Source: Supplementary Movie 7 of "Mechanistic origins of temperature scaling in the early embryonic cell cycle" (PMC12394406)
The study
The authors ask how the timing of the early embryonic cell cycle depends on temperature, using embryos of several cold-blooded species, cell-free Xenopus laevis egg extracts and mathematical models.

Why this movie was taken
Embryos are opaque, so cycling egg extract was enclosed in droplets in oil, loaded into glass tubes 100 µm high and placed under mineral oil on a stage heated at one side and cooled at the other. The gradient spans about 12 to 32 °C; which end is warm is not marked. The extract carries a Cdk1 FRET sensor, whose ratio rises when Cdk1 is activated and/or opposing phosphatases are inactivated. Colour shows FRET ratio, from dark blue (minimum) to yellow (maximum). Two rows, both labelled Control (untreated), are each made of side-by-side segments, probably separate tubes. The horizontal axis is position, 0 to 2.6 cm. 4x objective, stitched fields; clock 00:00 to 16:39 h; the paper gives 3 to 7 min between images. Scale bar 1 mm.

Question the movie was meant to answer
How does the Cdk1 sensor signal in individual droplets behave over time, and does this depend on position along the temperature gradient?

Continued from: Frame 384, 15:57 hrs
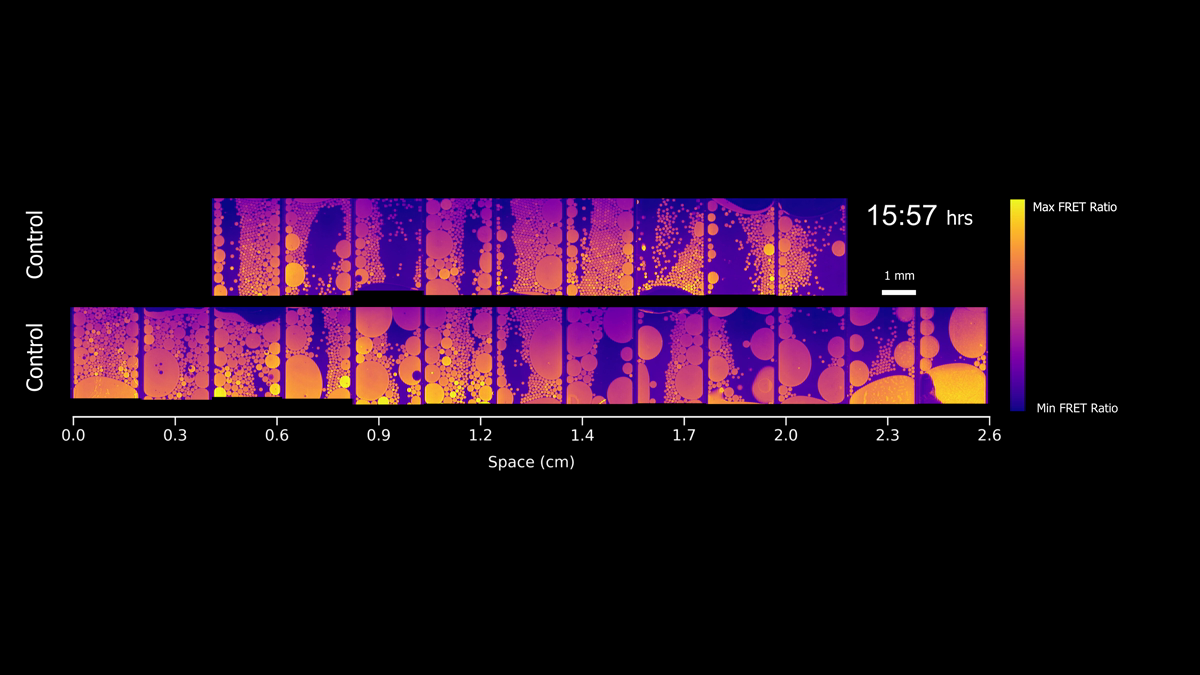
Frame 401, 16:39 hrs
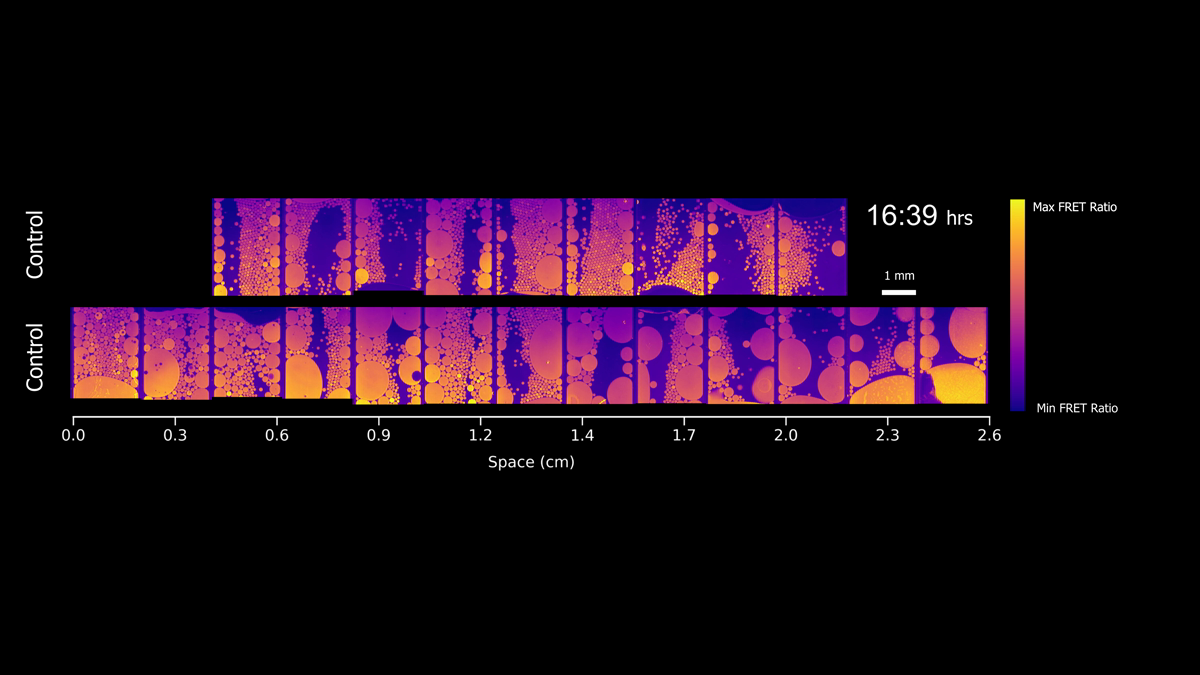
The Cdk1 clocks are still firing as the movie nears 17 hours, each droplet now mostly on its own schedule. In the lower row, the large droplet just above 0.85 cm, at the upper end of its tube, is high at 15:57 and exits by 16:18, middle-facing side first, so one cytoplasm still shuts Cdk1 off in the order seen earlier on this flank. It had not fired since about 09:20, while its neighbours kept cycling. The small droplets beneath it exit one after another. In the 1.05–1.2 cm tube, scale-facing droplets at opposite edges near maximum by 16:12–16:18, then exit by about 16:24 and 16:33.

In the upper row, a large droplet near 0.67 cm falls by 16:12 as one near 0.86 cm climbs to near maximum by 16:33, so similar positions no longer share phase. In the large 0.2–0.3 cm droplet a Cdk1 front enters from the middle-facing side at about 16:24 and has crossed much of it by 16:39, about three and a half hours after its last peak, probably reflecting slow pace and dwindling energy. The largest droplets beyond 2.4 cm stay high without a clear cycle, so arrest and very slow cycling remain unresolved there.

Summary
Each droplet is a sealed cytoplasm in which cyclin B synthesis, abrupt Cdk1 activation and APC/C-driven cyclin destruction can repeat as an autonomous clock. The sensor reports the balance between Cdk1 and its opposing phosphatases; the underlying molecular steps are known from other work. Phase already differed with position at the start. By 00:15 upper-row droplets from 0.4 to 1.4 cm had fired almost together, those at 1.0–1.2 cm first, and from about 00:48 lower-row droplets at 0.8–1.2 cm fired, with both flanks following. Central rounds lasted roughly 70–75 min early on, while flank clocks fell behind until successive rounds overlapped (02:39, 04:48). Most tracked clocks then slowed round by round, central ones to about 150–190 min by 14:40, probably through energy depletion, as proposed for other extract droplets (PMC5922972). Neighbours drifted apart, reaching near antiphase by about 09:00. Many droplets still cycled at 16:39; the largest beyond 2.4 cm never showed a clear cycle.

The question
The movie answers the first part clearly: many droplets show repeated Cdk1 sensor pulses for over 16 hours, with individual periods that lengthen. It answers the second partly. Timing depends on position: both rows fire outward from about 0.8–1.2 cm, with early periods of about 70 min there, about 80–85 min near 0.65 and 1.6 cm, about 2 h near 0.25 and 2.05 cm, and 2.5 h near 0 cm. This suggests a fastest pace mid-gradient and slowing on both sides. The two ends differ: clocks near 0 cm are slow but keep cycling, whereas near 2.15 cm intervals stretch from about 3 to over 6 h, two droplets just beyond 2.2 cm fire only once, and the largest beyond 2.4 cm do not cycle. The warm end is unmarked, so temperature scaling cannot be read directly. If the gradient is linear, the fastest region lies near 23–26 °C if 0 cm is warm, or 18–21 °C if it is cold; frog embryos develop faster with warming over roughly 12–26 °C (PMC8377445), so 0 cm is probably the warm end, but this is a guess and tube differences could contribute. By 09:39–16:39, individual drift largely masks position.

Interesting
First, neighbouring clocks slow unequally. Lower-row droplets near 0.88 and 1.0 cm went from firing within about 10 min of each other to near antiphase and back to overlap by 14:40, the faster one gaining about a full cycle. Unequal cyclin mRNA, energy reserves or nuclei could explain this. The drift is clear, its cause unknown; measure droplet contents and add an energy-regenerating system.

Second, the large droplet near 1.35 cm changes how it fires. It activates almost at once in early rounds, middle-facing side slightly ahead. From about 05:00 a front crosses it, slowing to a steady 55–65 µm/min by 08:20 and later spreading from one spot inside it. Mitotic trigger waves in continuous extract have this speed and the same change from near synchrony to ordered waves (PMC11237086), so phase waves probably gave way to diffusion-coupled Cdk1 feedback. I am sure of the speeds, less of the mechanism; slow the feedback with a Cdc25 inhibitor and look for a nucleus at the starting spot.

Third, small droplets tend to fire and exit later than larger neighbours, by a few minutes at first and about 15 min by the fourth round, as slower clocks would. Smaller extract droplets also run slower in other work (PMC5922972); partitioning or surface losses might cause it. Confidence is moderate; compare size-controlled droplets at constant temperature. Separately, one droplet near 0.8 cm stayed high for about 6 h and then faded over many hours without cycling.

